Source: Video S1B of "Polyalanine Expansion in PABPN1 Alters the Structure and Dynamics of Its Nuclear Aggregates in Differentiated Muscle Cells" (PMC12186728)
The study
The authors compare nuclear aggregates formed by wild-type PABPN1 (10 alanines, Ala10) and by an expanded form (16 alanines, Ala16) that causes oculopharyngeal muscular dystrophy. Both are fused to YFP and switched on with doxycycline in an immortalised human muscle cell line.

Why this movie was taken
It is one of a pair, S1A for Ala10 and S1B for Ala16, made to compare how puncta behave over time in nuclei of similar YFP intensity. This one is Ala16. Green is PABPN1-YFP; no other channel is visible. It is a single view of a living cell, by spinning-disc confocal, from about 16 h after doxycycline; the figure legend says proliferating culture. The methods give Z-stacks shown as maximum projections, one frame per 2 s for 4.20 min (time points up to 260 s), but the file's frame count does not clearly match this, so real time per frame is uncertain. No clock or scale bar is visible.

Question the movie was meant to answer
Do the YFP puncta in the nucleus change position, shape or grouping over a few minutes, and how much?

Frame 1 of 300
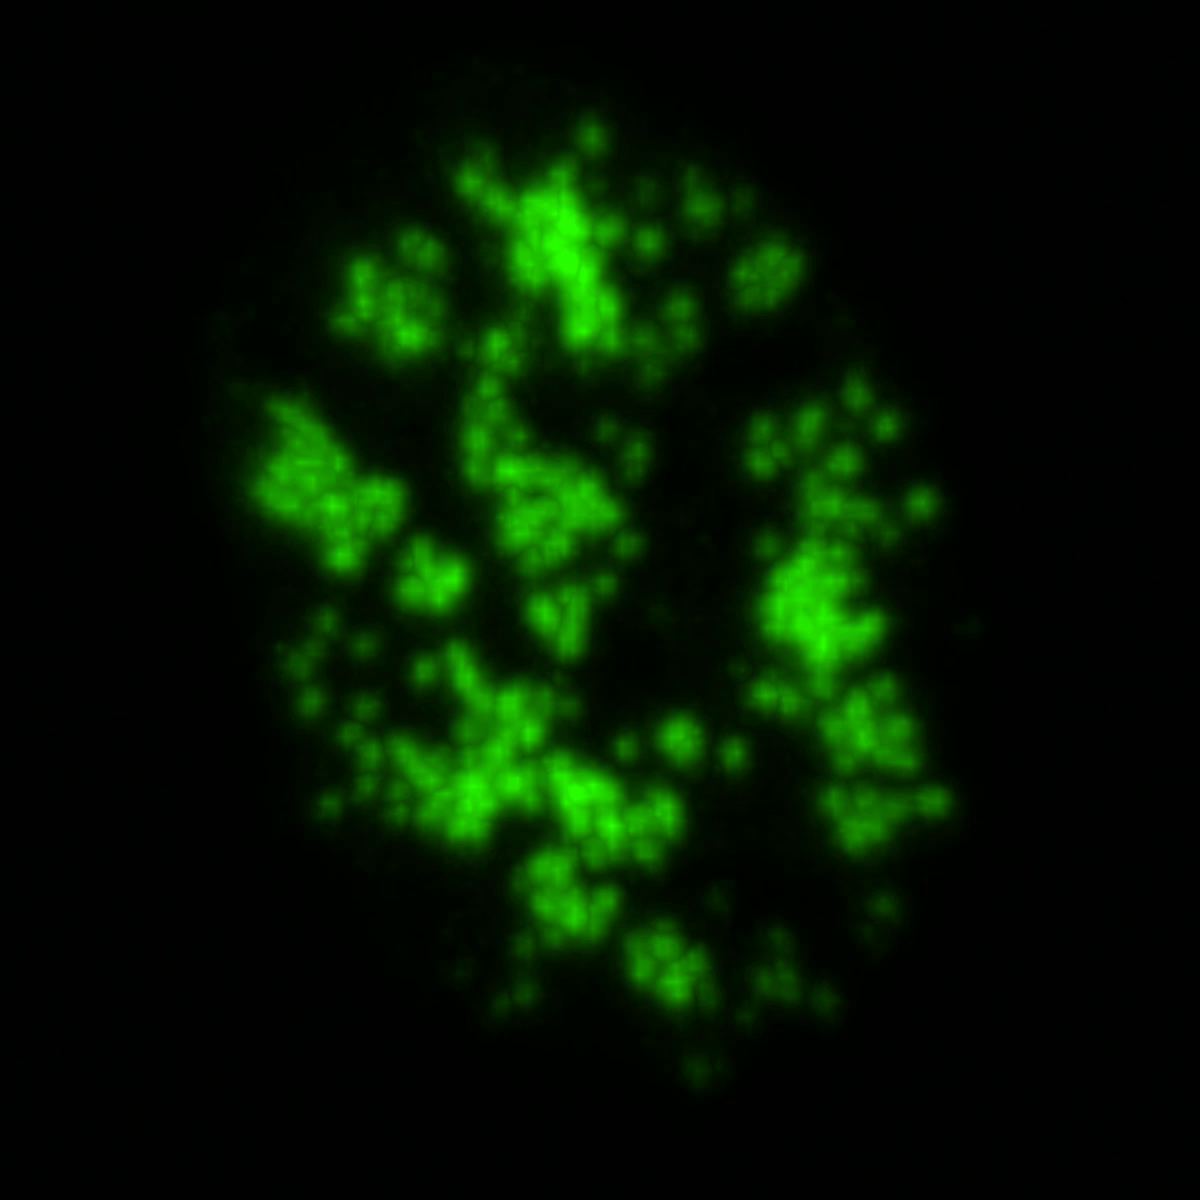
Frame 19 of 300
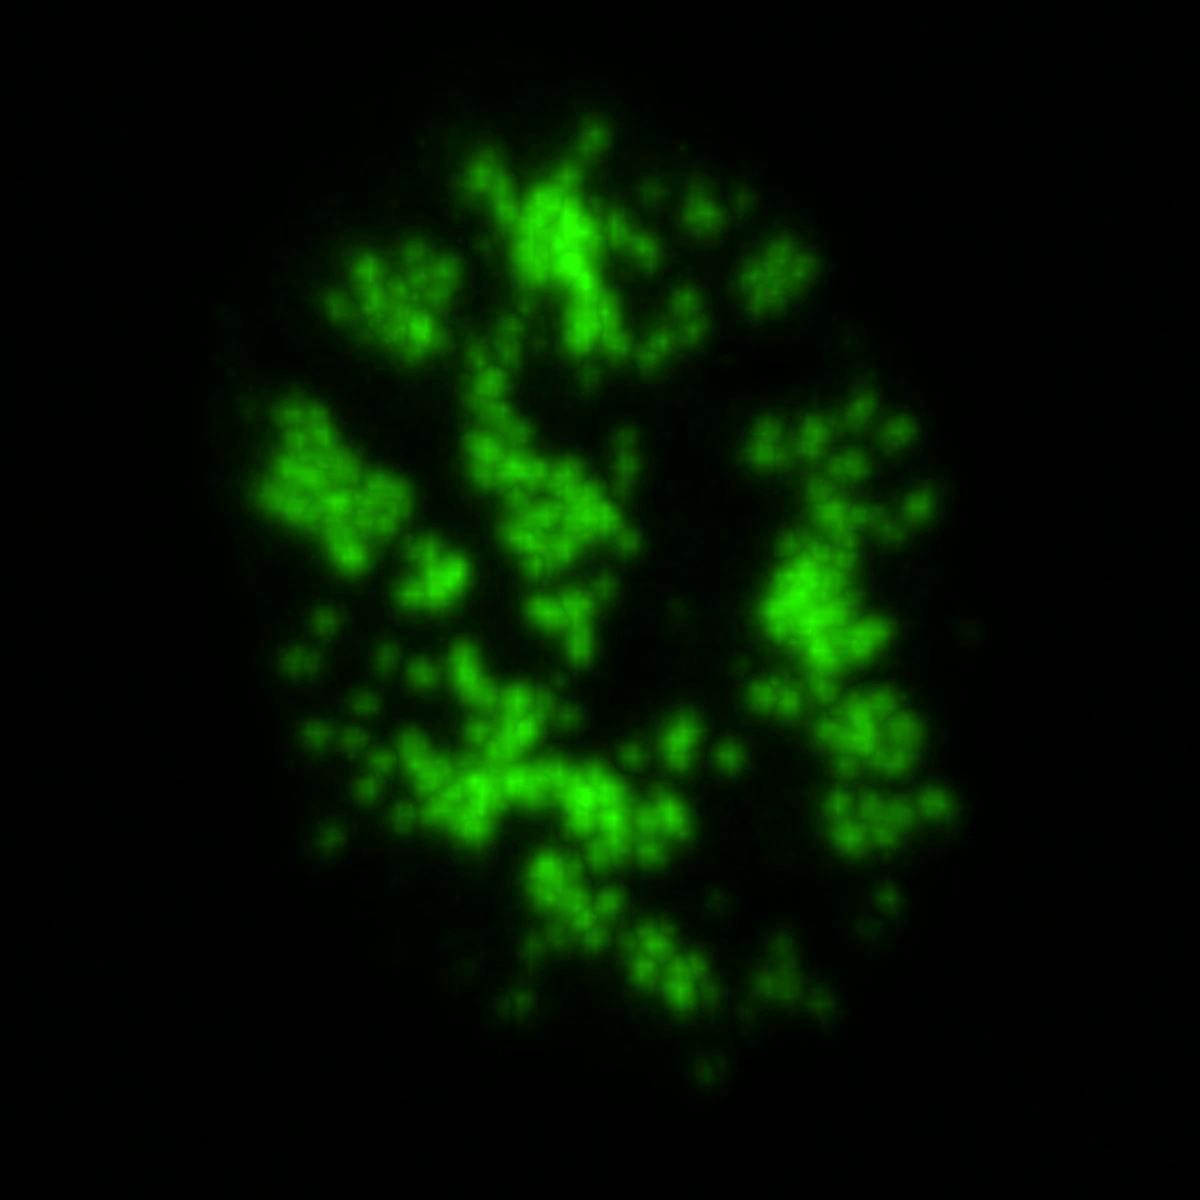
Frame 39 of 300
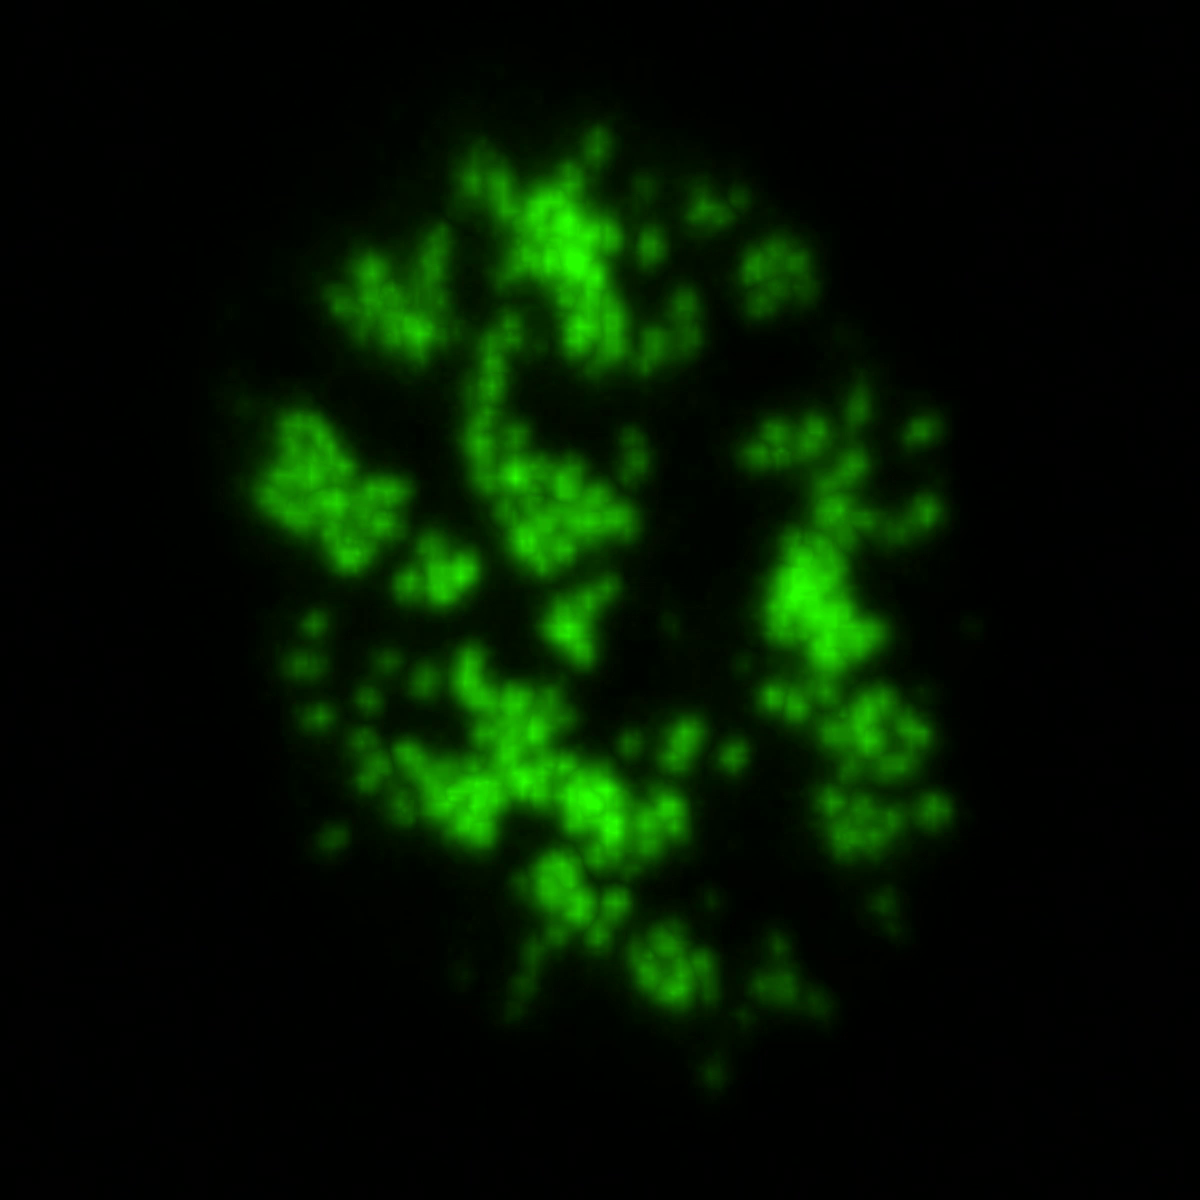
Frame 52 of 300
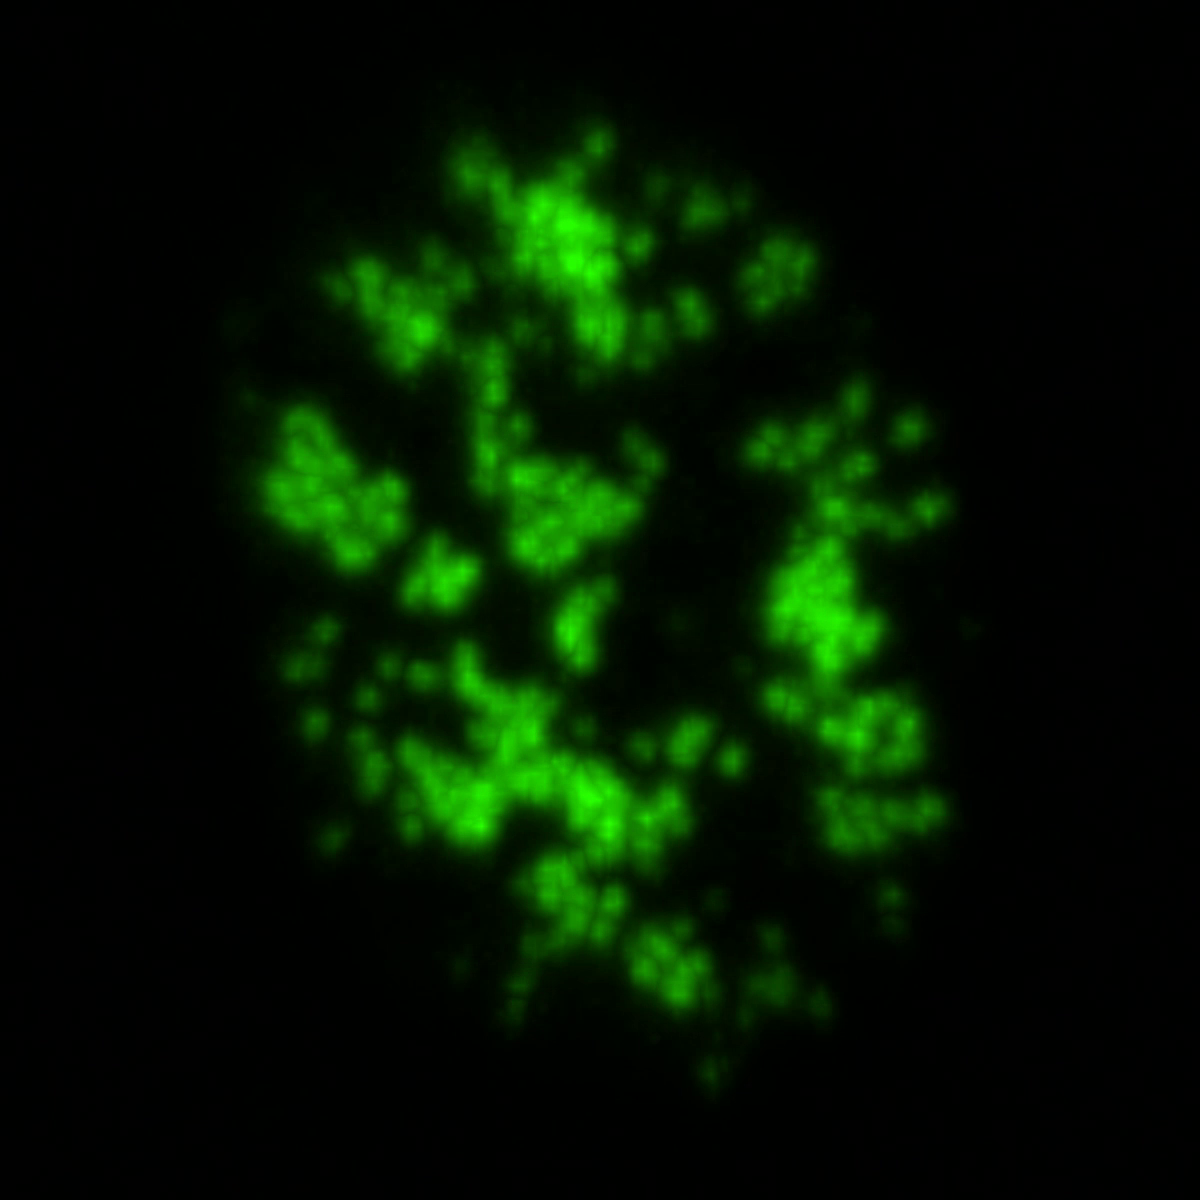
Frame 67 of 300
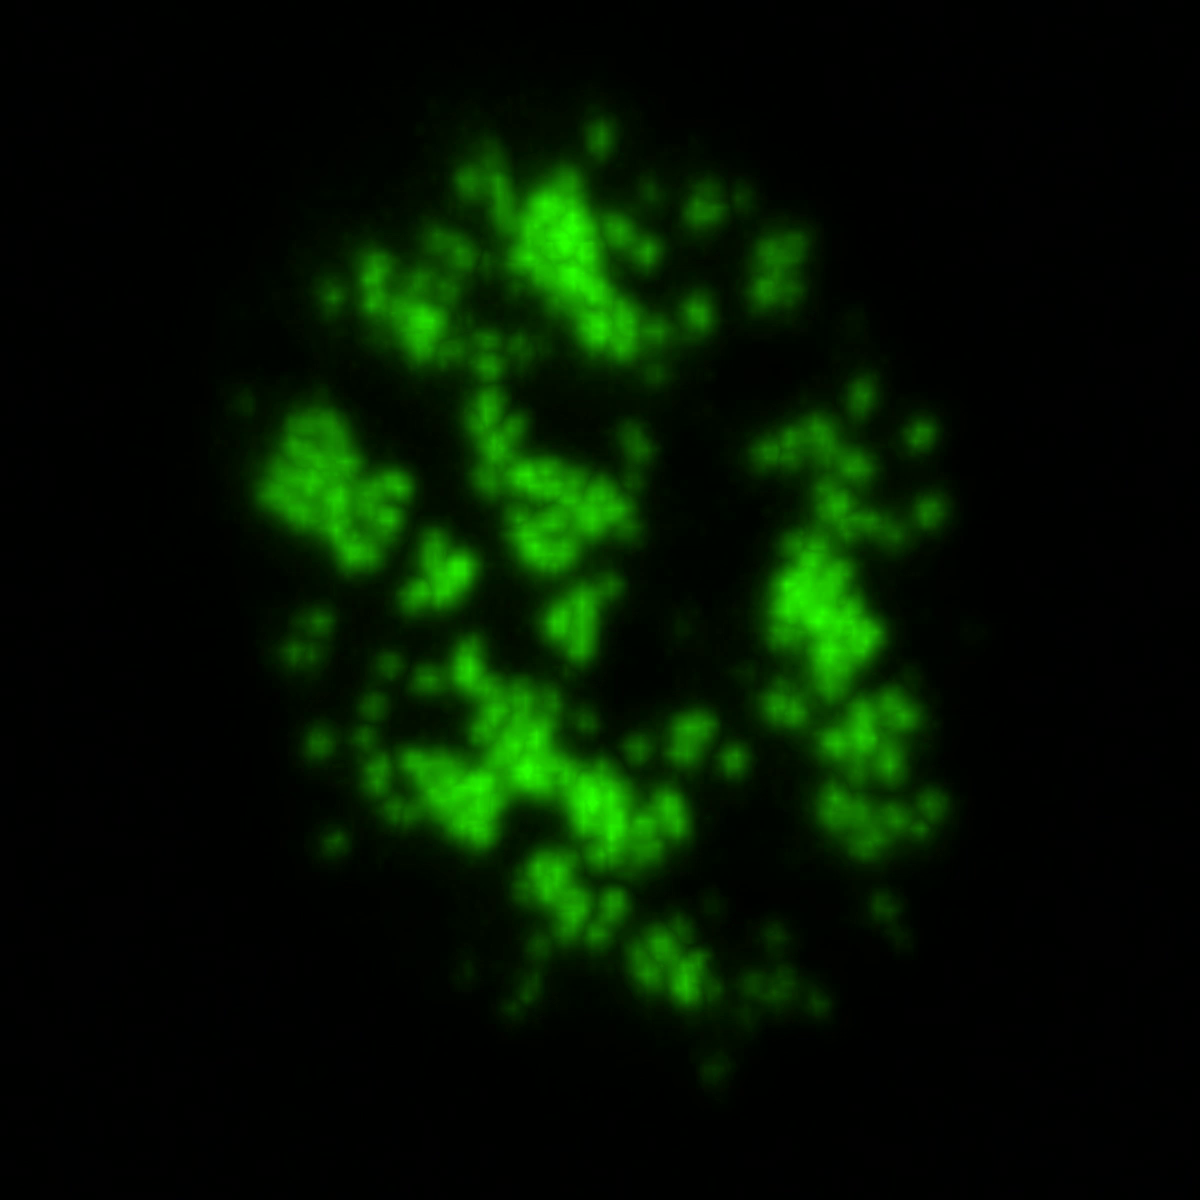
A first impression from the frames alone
Puncta keep a similar small size next to large clusters, with no obvious coarsening. Frames: lone puncta and those in clusters have similar apparent diameters. Small isolated ones beside large clusters are not obviously consumed or swollen from start to end. Knowledge: liquid droplets of unequal size in a shared medium tend to coarsen by fusion or ripening, although chromatin elasticity can arrest this. Inference: Ala16 assemblies may be a size-limited unit (an RNA or protein coat, a gelled interior, or a chromatin mesh limit) that packs like sticky colloids. The apparent size may instead be set by optical resolution.

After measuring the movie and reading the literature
Small PABPN1 puncta persist beside large clusters
In one nucleus filmed for about four minutes, 10 of 11 tracked small PABPN1 puncta kept their light to within about 15%, and 7 of 7 in a nucleus with the non-disease protein did too, but this is too short and too blurred to show a fixed unit size.

The tests that would decide mechanism (super-resolution sizing, half-bleaching, depth-resolved contacts, hours-long movies) cannot be run on these files. What follows concerns one Ala16 nucleus and one Ala10 nucleus.

The first reader saw small Ala16 puncta sitting unchanged beside large clusters and asked whether they are a size-limited unit that packs like sticky particles.

The persistence is seen. The file holds about 120 distinct images, matching the stated 260 s. Of 11 isolated puncta tracked for 82-120 images, 10 kept their bleach-corrected light within 15%. All 8 that were isolated at the start were followed for at least 82 images. Artificial spots at 20 empty sites show that a 15% change is usually detectable, but a first test at 6 sites, some crowded, missed even 30% at two. Against this, the brightest punctum gained 31% and the dimmest lost 15%, as ripening would predict; across all 11 there is no significant trend. Puncta inside or joining clusters were not measured, so this concerns isolated survivors.

It is not a feature of the disease protein: 7 of 7 tracked Ala10 puncta kept their light within 10%.

The uniform size is only apparent. Light ranges 11-fold while width ranges from 22 to 30 pixels, yet width rises with light (rho 0.90). Blur and geometry can compress widths, but my blur models fit individual puncta poorly. Bright peaks inside clusters are closer together than random points of isolated-punctum width would give, while finer 16-pixel blur reproduces them. So pure resolution is not the whole story, and packed smaller bodies are not excluded.

Contacts do not decide it. Of 33 projected close approaches in Ala16, 18 separate again, and one pair stays an elongated doublet for about 65 s; either may be overlap at different depths.

Four minutes is a short clock. PABPN1-10A and -17A puncta fuse in HeLa cells over 24-48 h while exchanging molecules quickly, and Ala16 puncta area rises from 12 to 72 h in the source paper (Fig 4E). Absence of coarsening over minutes therefore does not require a coat, gel or mesh; chromatin restraint and gelation remain possible and untested.

The packing idea is already in the paper, whose electron microscopy shows hollow spheres aggregating into bouquets of 'connected punctate units', though at 72 h in differentiated cells. Appendix pictures, including S4, could not be viewed. What is left as new is a short live measurement, of low interest.

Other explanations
1) Size-limited units that pack without merging (about 20%). FOR: EM shows hollow spheres joined into bouquets; cluster peaks are closer than random points of isolated-punctum width; 18 of 33 close pairs separate again; 1 doublet lasts about 65 s. AGAINST: 11-fold light range, width rising with light, EM bodies of unequal size by eye, same flatness in Ala10; random 16-px points reproduce cluster spacing and contrast.
2) Gelled or solid interior (contributor, about 25%; overlaps with 1). FOR: high Ala16 insolubility, authors' gelation suggestion. AGAINST: 17A puncta recover fast after bleaching, like 10A. Untested here.
3) Chromatin restraint (contributor, about 25%; overlaps). FOR: simulations of nucleoli. No DNA channel here; untested.
4) Size sameness purely from resolution (about 10%). FOR: narrow widths. AGAINST: width rises with light; finer peaks inside clusters.
5) Active size control as proposed for BRD4, under 5%; untested.
6) Slow ripening below detection (about 20%, compatible with the best explanation). FOR: brightest +31%, dimmest -15%. AGAINST: no significant trend across 11.

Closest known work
Nearest: PMC12186728 (source, opened): punctate units joined in bouquets, by EM, fixed, 72 h, differentiated cells. Left as new: only a minutes-long live measurement that 10 of 11 (Ala16) and 7 of 7 (Ala10) isolated puncta keep their light.
PMC10403730 (opened): PABPN1 variants in HeLa; small 10A and 17A puncta fuse over 24-48 h, 24A and 31A stay small; fast exchange for 10A and 17A. Same protein; different cells and time scale.
PMC13643503 (opened): BRD4 foci near the resolution limit do not coarsen over an hour and resolve into smaller droplets of a wide size range. Same pattern, different protein.
PMC8613291 (opened): simulations in which chromatin slows nucleolar coalescence.
PMC13437119 (opened in passages): OPMD muscle-cell model with A16; nothing on coarsening in those passages.
PMC7360371, PMC8316449, PMC12548355 (abstracts only): theory of droplets that do not merge.

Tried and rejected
Peak spacing as a unit size: not decisive, since 16-px random points reproduce it but 20-24 px ones do not. An earlier draft took this as plain support for blur; corrected. Native camera pixel: only the 8-px compression period was found. Weighted cluster size: too noisy. The +31% punctum (y208 x700) was said in the draft to be unused; it is in the n=11 mean, and both versions are now given. It is crowded and may be two overlapping puncta, which is not shown. The doublet dip measure sometimes picked a neighbour; only rows with both members count.

